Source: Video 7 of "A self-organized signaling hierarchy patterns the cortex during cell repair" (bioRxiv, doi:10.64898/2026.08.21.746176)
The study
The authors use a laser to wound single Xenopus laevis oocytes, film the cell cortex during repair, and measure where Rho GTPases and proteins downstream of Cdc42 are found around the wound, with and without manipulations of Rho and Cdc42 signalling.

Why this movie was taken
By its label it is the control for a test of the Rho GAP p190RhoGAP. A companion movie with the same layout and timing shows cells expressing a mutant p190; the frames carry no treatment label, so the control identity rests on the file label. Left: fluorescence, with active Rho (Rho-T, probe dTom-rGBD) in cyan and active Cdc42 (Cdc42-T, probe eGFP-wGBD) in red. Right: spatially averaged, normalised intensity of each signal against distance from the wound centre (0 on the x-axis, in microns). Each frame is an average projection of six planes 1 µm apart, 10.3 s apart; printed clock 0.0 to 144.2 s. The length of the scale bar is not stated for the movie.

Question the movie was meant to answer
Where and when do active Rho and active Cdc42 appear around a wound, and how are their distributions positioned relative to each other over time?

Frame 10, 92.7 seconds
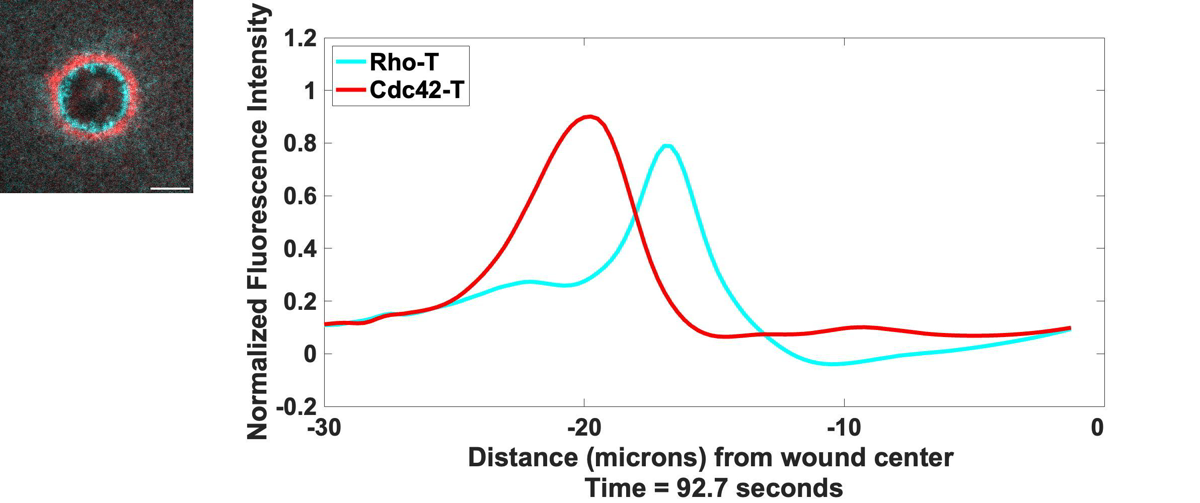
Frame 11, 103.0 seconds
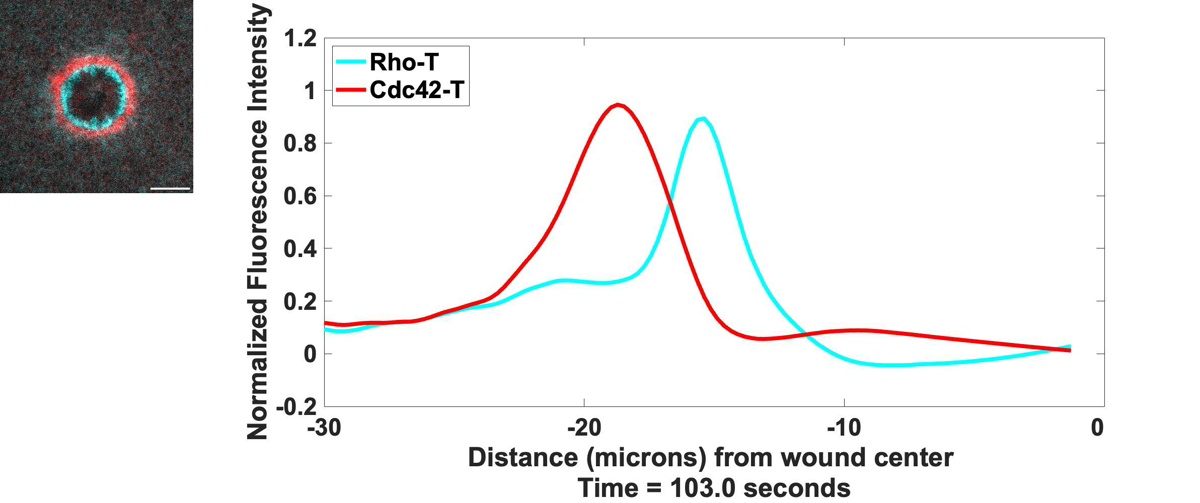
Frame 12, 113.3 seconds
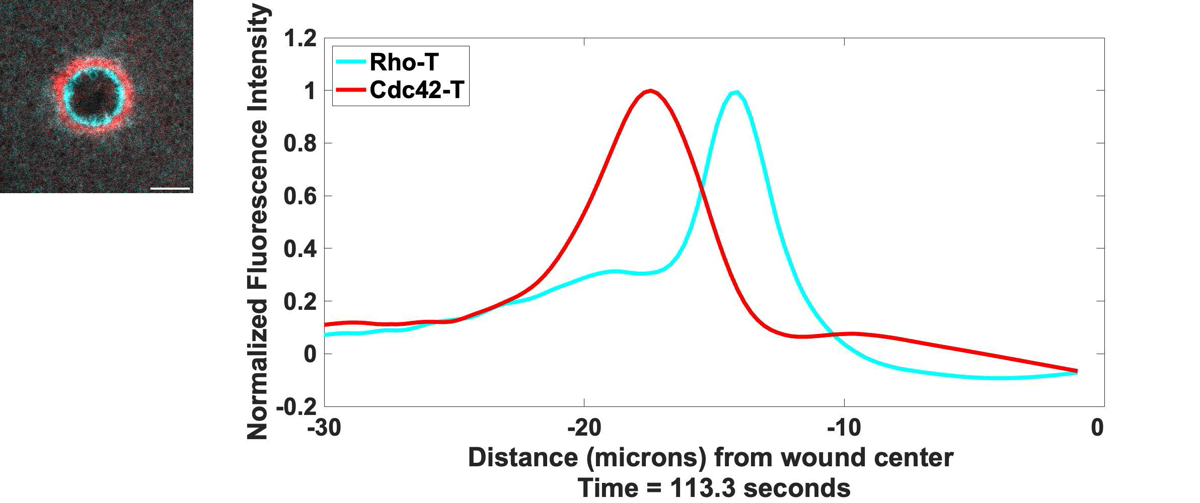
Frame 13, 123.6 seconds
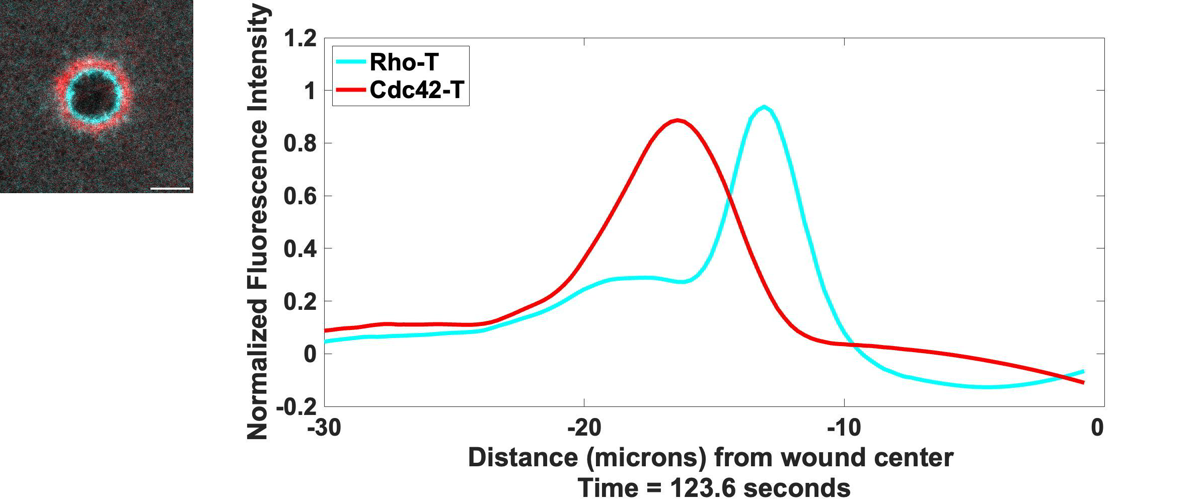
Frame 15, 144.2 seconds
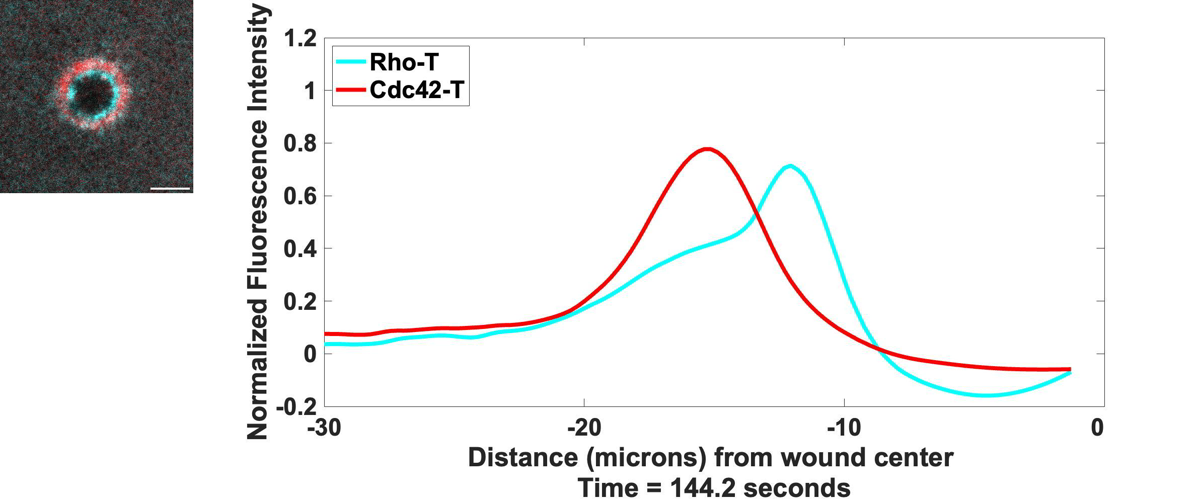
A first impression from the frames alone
Segregation breaks down late and one-sidedly: Rho-T rises in the Cdc42 zone while the Rho rim and Cdc42-T fall. Seen: between 123.6 and 144.2 s Rho-T beneath the Cdc42-T peak goes from about 0.28 through about 0.34 to about 0.41, and the dip there disappears. Over the same time the Rho-T peak falls from about 0.94 to 0.71 and the Cdc42-T peak from about 0.89 to 0.78. In the image the Cdc42 ring becomes pale with overlap. Cdc42-T does not gain at the Rho peak in return. Inference: Rho inhibition in the Cdc42 zone, possibly by p190 or another GAP, weakens late in repair, or active Rho spreads outward. Bleaching or defocus alone should not raise the signal, and bleed-through from a falling Cdc42-T signal should not either. The background does not say the zones remix before closure, so this control may drift toward the mutant-like pattern with time.

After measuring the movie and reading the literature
Active Rho refills the Cdc42 ring late
In two of two filmed control frog-egg wounds, active Rho rises late in the surrounding Cdc42 ring, where it had been held low, while the bright Rho rim at the wound edge fades; the cause was not tested.

What could not be tested comes first: no available movie follows p190 or GAP activity together with Rho late in repair, and only two control cells carry both probes. The cause is therefore inference.

Around a frog oocyte wound, active Rho sits at the edge and active Cdc42 just outside it. The paper shows that Cdc42, through p190RhoGAP, holds Rho down in the Cdc42 zone. The first reader claimed that this separation weakens late in an untreated cell.

The observation holds. Plotted Rho under the Cdc42 peak goes from 0.27 to 0.35 to 0.41 in the last three frames, while the Rho rim falls from 0.93 to 0.71 and Cdc42 from 0.89 to 0.78. Profiles taken relative to a fitted, non-circular rim give the same rise under three rim definitions (ratio 0.27 to 0.55), in 11 of 12 sectors. Blur that lowers the rim enough gives too little signal in the Cdc42 zone and too much inside the wound.

Late Rho gain with a fading rim is present in 2 of 2 control cells. In S1, Rho under the Cdc42 peak is near zero at frames 18-21 and then rises three- to fourfold. Not everything repeats: there Cdc42 stays high, a trough persists to frame 28, and the rise comes at a smaller radius. By eye, a third control in Fig S1A also loses its dip late, but one cell in Fig S1C keeps it at 179 s. In the one mutant movie the ratio stays flat and high, although absolute Rho in the zone also rises.

"Segregation breaks down" is too strong: in S7 the peaks remain 3.3 um apart, far from the mutant.

The best explanation, about even odds, is that removal of active Rho on its outer side stops keeping up as the wave slows. Published work attributes the shape of the Rho zone to trailing-edge inactivation. Loss of p190 is disfavoured, since in one other cell it remains at the Cdc42 peak; but its peak moves forward there, from 0.4 to 1.0 um ahead of Cdc42, so a shift of GAP away from the middle of the zone is possible. Outward spread of rim Rho is also possible.

The paper reports the dip but, in the parts read, not its loss, and captions S7 as mutually exclusive. Eight of its figures were not opened. Four searches found no report, but key earlier papers were not reachable. This is a modest, real feature in two cells, and a caution about late frames.

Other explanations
1. Active Rho spreads outward from the rim, or rim Rho is left behind as the wave stalls. About 18%. For: rim loss (52) exceeds outer gain (36). Against: the rim does not broaden inward (1.77 to 1.85 um). Not excluded.
2. p190 leaves or moves forward first. About 14%. Against leaving: in the one p190 control movie (S6), p190 at the Cdc42 peak rises from 0.54 to 0.79 and ends at 0.75, at Cdc42 radii down to 13 um; Fig S6F shows p190 still rising as Rho width creeps up. For a forward shift: the p190 peak moves from 0.4 to 1.0 um ahead of the Cdc42 peak, p190 at the Cdc42 peak falls from about 0.96 to 0.81 of its own maximum, and it dips from 0.79 to 0.72 near the end. Other cell, tagged p190, no data at late-S1 radii.
3. Crowding: the weak Rho band behind the Cdc42 zone is concentrated as the ring shrinks. About 11%. Against: signal 6-8 um behind the rim does not rise, and the circumference-weighted outer amount does. For: the outer hump in S1 persists at +2.5 um.
4. Optics, non-circular averaging, bleed-through, scaling. About 7%. Rim-relative profiles and the blur test argue against. In S1 a Cdc42 signal of about 177 gives at most about 6 grey levels in the Rho channel, and Rho rises by far more than Cdc42. From S1 frame 28 the zones are under 3 um apart, so overlap cannot be separated from blur. S1 background steps up by 2-4 grey levels at frames 23-25 (subtracted). Out-of-plane tilt of the closing cortex is not excluded.

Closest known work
Nearest opened: PMC6910828 (Golding 2019, passages around searched words). Same oocyte wounds; it says active Rho is preferentially lost at its trailing edge by RhoGAP1/8 and that GDI removes active Cdc42 throughout its zone. Same: trailing inactivation shapes the Rho zone. Differs: the passages read do not describe late refilling. 
The source preprint (opened): blocking Cdc42 (Chn1GAP-C2) or p190 (R1278A) makes Rho enter the Cdc42 zone. Left as new: that a milder rise occurs late without manipulation, in 2 of 2 control movies measured, and its size.
Not opened: PMC6910825 (commentary on Golding 2019) and PMC10036328 (Drosophila Scar, related only by topic). Benink and Bement 2005, Vaughan 2011, Burkel 2012 and Moe 2021 did not come up in four searches and were not read, so a prior description there is not excluded.

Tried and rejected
Fixed-circle averaging (three rim definitions agree). Blur. Saturation. Rising background in S7 (it falls). A few bright sectors (11-12 of 12 rise). Bleed-through (S1 bound). Drift to the mutant pattern: at matched time S8 has ratio 0.90 and separation 1.5 um against 0.57 and 3.3 um in S7. First digitising attempts failed on code errors and were rerun. Arp2/3, cofilin and cortactin movies (S3-S5) were not opened. Could not be run: p190 with Rho in late frames, and more control cells.

